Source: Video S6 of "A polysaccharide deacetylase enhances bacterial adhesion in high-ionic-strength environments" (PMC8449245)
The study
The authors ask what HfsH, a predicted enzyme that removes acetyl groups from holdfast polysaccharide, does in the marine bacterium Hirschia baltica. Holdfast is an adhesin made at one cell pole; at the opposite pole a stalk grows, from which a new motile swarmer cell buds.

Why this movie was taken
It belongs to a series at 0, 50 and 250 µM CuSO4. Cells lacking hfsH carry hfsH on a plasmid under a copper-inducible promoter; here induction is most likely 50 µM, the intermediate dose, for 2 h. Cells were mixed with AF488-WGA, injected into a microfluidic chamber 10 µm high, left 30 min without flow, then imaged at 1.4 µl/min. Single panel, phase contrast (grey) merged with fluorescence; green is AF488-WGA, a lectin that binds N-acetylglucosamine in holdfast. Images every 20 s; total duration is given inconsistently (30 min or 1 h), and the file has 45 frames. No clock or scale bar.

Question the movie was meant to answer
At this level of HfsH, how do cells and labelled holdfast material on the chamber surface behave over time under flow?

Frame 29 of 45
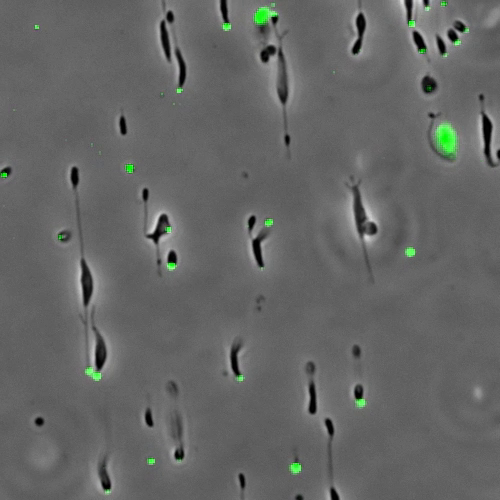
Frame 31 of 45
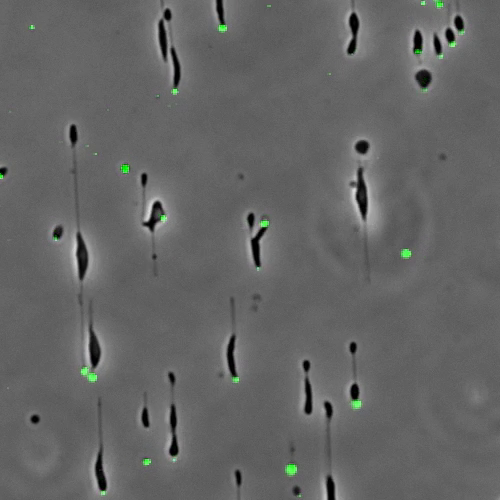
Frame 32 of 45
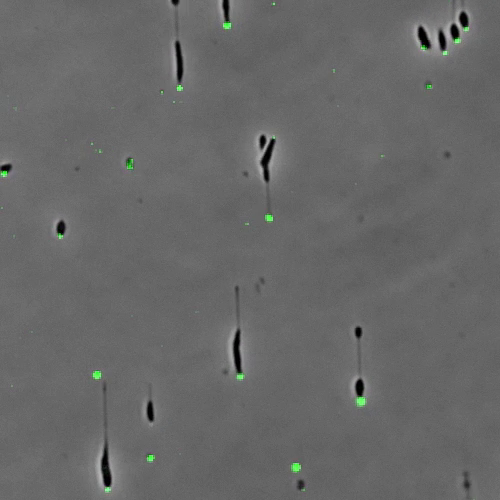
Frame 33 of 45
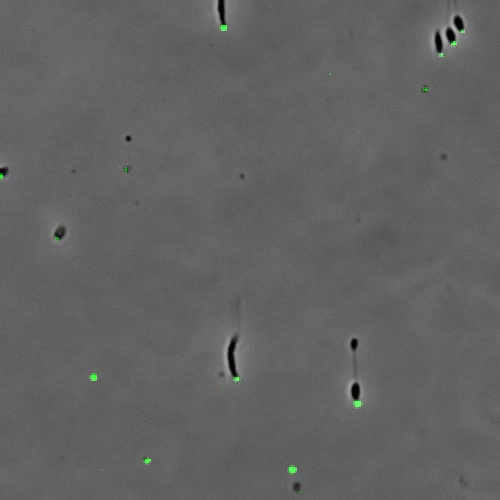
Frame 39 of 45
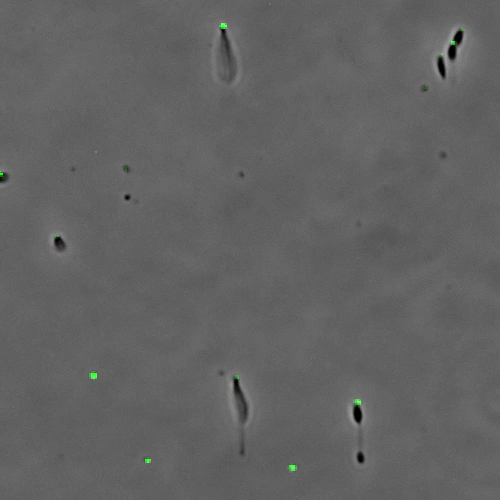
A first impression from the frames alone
Stalks may stretch reversibly under load, like springs. Seen: the gap between body and bud in the surviving budding cell grows by roughly a quarter between frames 31 and 32, as the second detachment burst strikes. It shrinks in frame 33 and stays close to its earlier length after flow reversal; this is a rough reading from the contact sheets. The bud looks dark and focused in both frame 31 and frame 32. The lower stalked cell also reaches farther from its fixed pole in frame 32. The long budding cell gains length on both sides of its body from frame 29 to 31. Inference: stalk envelope may stretch elastically, or a slack stalk may straighten. Tilt is the main alternative, but enough foreshortening should have blurred the bud in frame 31. If the stretch is real, stalks could act as shock absorbers and report local drag. The notes describe straightening but not a change of stalk length.

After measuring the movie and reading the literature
Bacterial stalks lengthen in flow, then shorten
In two Hirschia cells, one in each of two movies, the thin stalk joining mother cell and bud became about 35-40% longer for one frame while neighbouring cells were being swept away, then returned to near its earlier length.

No z-stack, flow record or force calibration exists for these movies, so cause and mechanism are inferred. What is seen is a change in stalk length, followed through recovery in two cells.

Hirschia baltica anchors by a holdfast at one pole and buds at the tip of a thin stalk at the other, so a cell in flow is a weight on a line. The first reader suggested that the line stretches. Between frames 31 and 33 most of the field is swept clean, and later cells point the other way. One budding cell survives. Its stalk, edge to edge, is 31.1 px in frame 31, 41.9 in 32, 34.6 in 33, then 30.0-30.6 to the end. Its body changes little, and spot separations hold to about 1%.

Tilt is the natural objection. In frames 25-30 this bud really is out of focus, with edge sharpness 14-16; in 31, 32 and 33 it is 29-30. A short stalk with a sharp bud argues against foreshortening as the whole cause. The test has limits: dark pixels are clipped, and in frame 35 the bud blurs without a change in distance. A stalk bowed out of plane is not strictly excluded.

Of six main-movie cells measured in the surge, five lengthen: the survivor by 35%, a lower stalked cell by 23%, the long cell by 20% between body and bud, a middle cell by 13% and a lower-right cell by 9%. The long cell was sharp before and during the change, and its body stayed at 44-45 px. Four of the five were not followed to recovery. The sixth, short-stalked, did not lengthen, and the top-left cell's body grew from 43 to 48 px, so tilt contributes in places.

The strongest support is one cell in mmc6, without inducer: 13.25, 14.5, 18.5, 15.25, 14.0 px through its own surge. Return is near, not exact. mmc8 cannot decide because cells tip over; the rest show no surge where viewed or were not inspected.

I put real reversible lengthening in these two cells at about 75%. Whether the wall stretches or membrane is drawn out and relaxes is unknown; stalk darkness gave no consistent thinning. Shock absorption is speculation.

The paper follows holdfast, not stalks, in text and Figure 4D. The nearest paper opened infers that Caulobacter stalk wall is built to resist bending or breakage in flow; it measures no extension. Stepped flow with membrane dye and z-stacks would settle the matter.

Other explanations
Tilt (foreshortening), about 12%: for a constant 55.5 px, the bud would sit about 33 px above the body in frames 31 and 36-45 (calculated), over 4 µm at about 0.13 µm per px (inferred from camera and lens), yet bud and body are both sharp. Tilt is real in frames 7-30 and contributes to the 30-31 change and the middle stalked cell. Limit: in frame 35 the bud is blurred at the same 44 px distance as in 36, so blur does not map simply onto length; it may be a focus shift.
Slack stalk straightening, about 11%: the arc would bow by some 11 px (calculated). The stalk looks straight in plane in 31 and is darker there than in 32, and the cell stays short in ten later frames of reversed flow. The long cell was straight and sharp beforehand. An out-of-plane bow is not excluded.
Image scaling, stage motion or blur, about 2%: spot separations hold to 1%.
Growth: excluded for the two followed cells, since they shorten within a frame. Yielding before failure: possible in the four main-movie cells not followed to recovery.

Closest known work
Nearest opened: PMC6373972 (passages). Caulobacter stalk peptidoglycan has more 3-3 crosslinks, proposed to resist bending or breakage in high flow. Same: the stalk as a mechanically special domain in flow. Differs: biochemical inference of a stiffer stalk, another species, no extension measured. Left as new: measured lengthening and recoil of a stalk in flow.
Not opened, search abstracts only: PMC6581867, Caulobacter in flow, pili not stalk; PMC5801468 and PMC3689610, holdfast by atomic force microscopy; PMC10945521 and PMC6650430, stalk growth and chromosome transfer in the budding Hyphomonas neptunium, no mechanics.
Nine searches found no report of reversible stalk extension in flow; they match titles and abstracts of open papers only.

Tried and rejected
Whole-frame registration: shifts of a few px only. Contour tracing jumped to a neighbour in frame 31 and was discarded; 32-45 agreed with straight distances. mmc6 centre distance in 32 (37.5 px) discarded because body and neighbour merged; edge gap used. Stalk darkness as a thinning test: inconsistent. mmc8 as a repeat: dominated by reorientation.

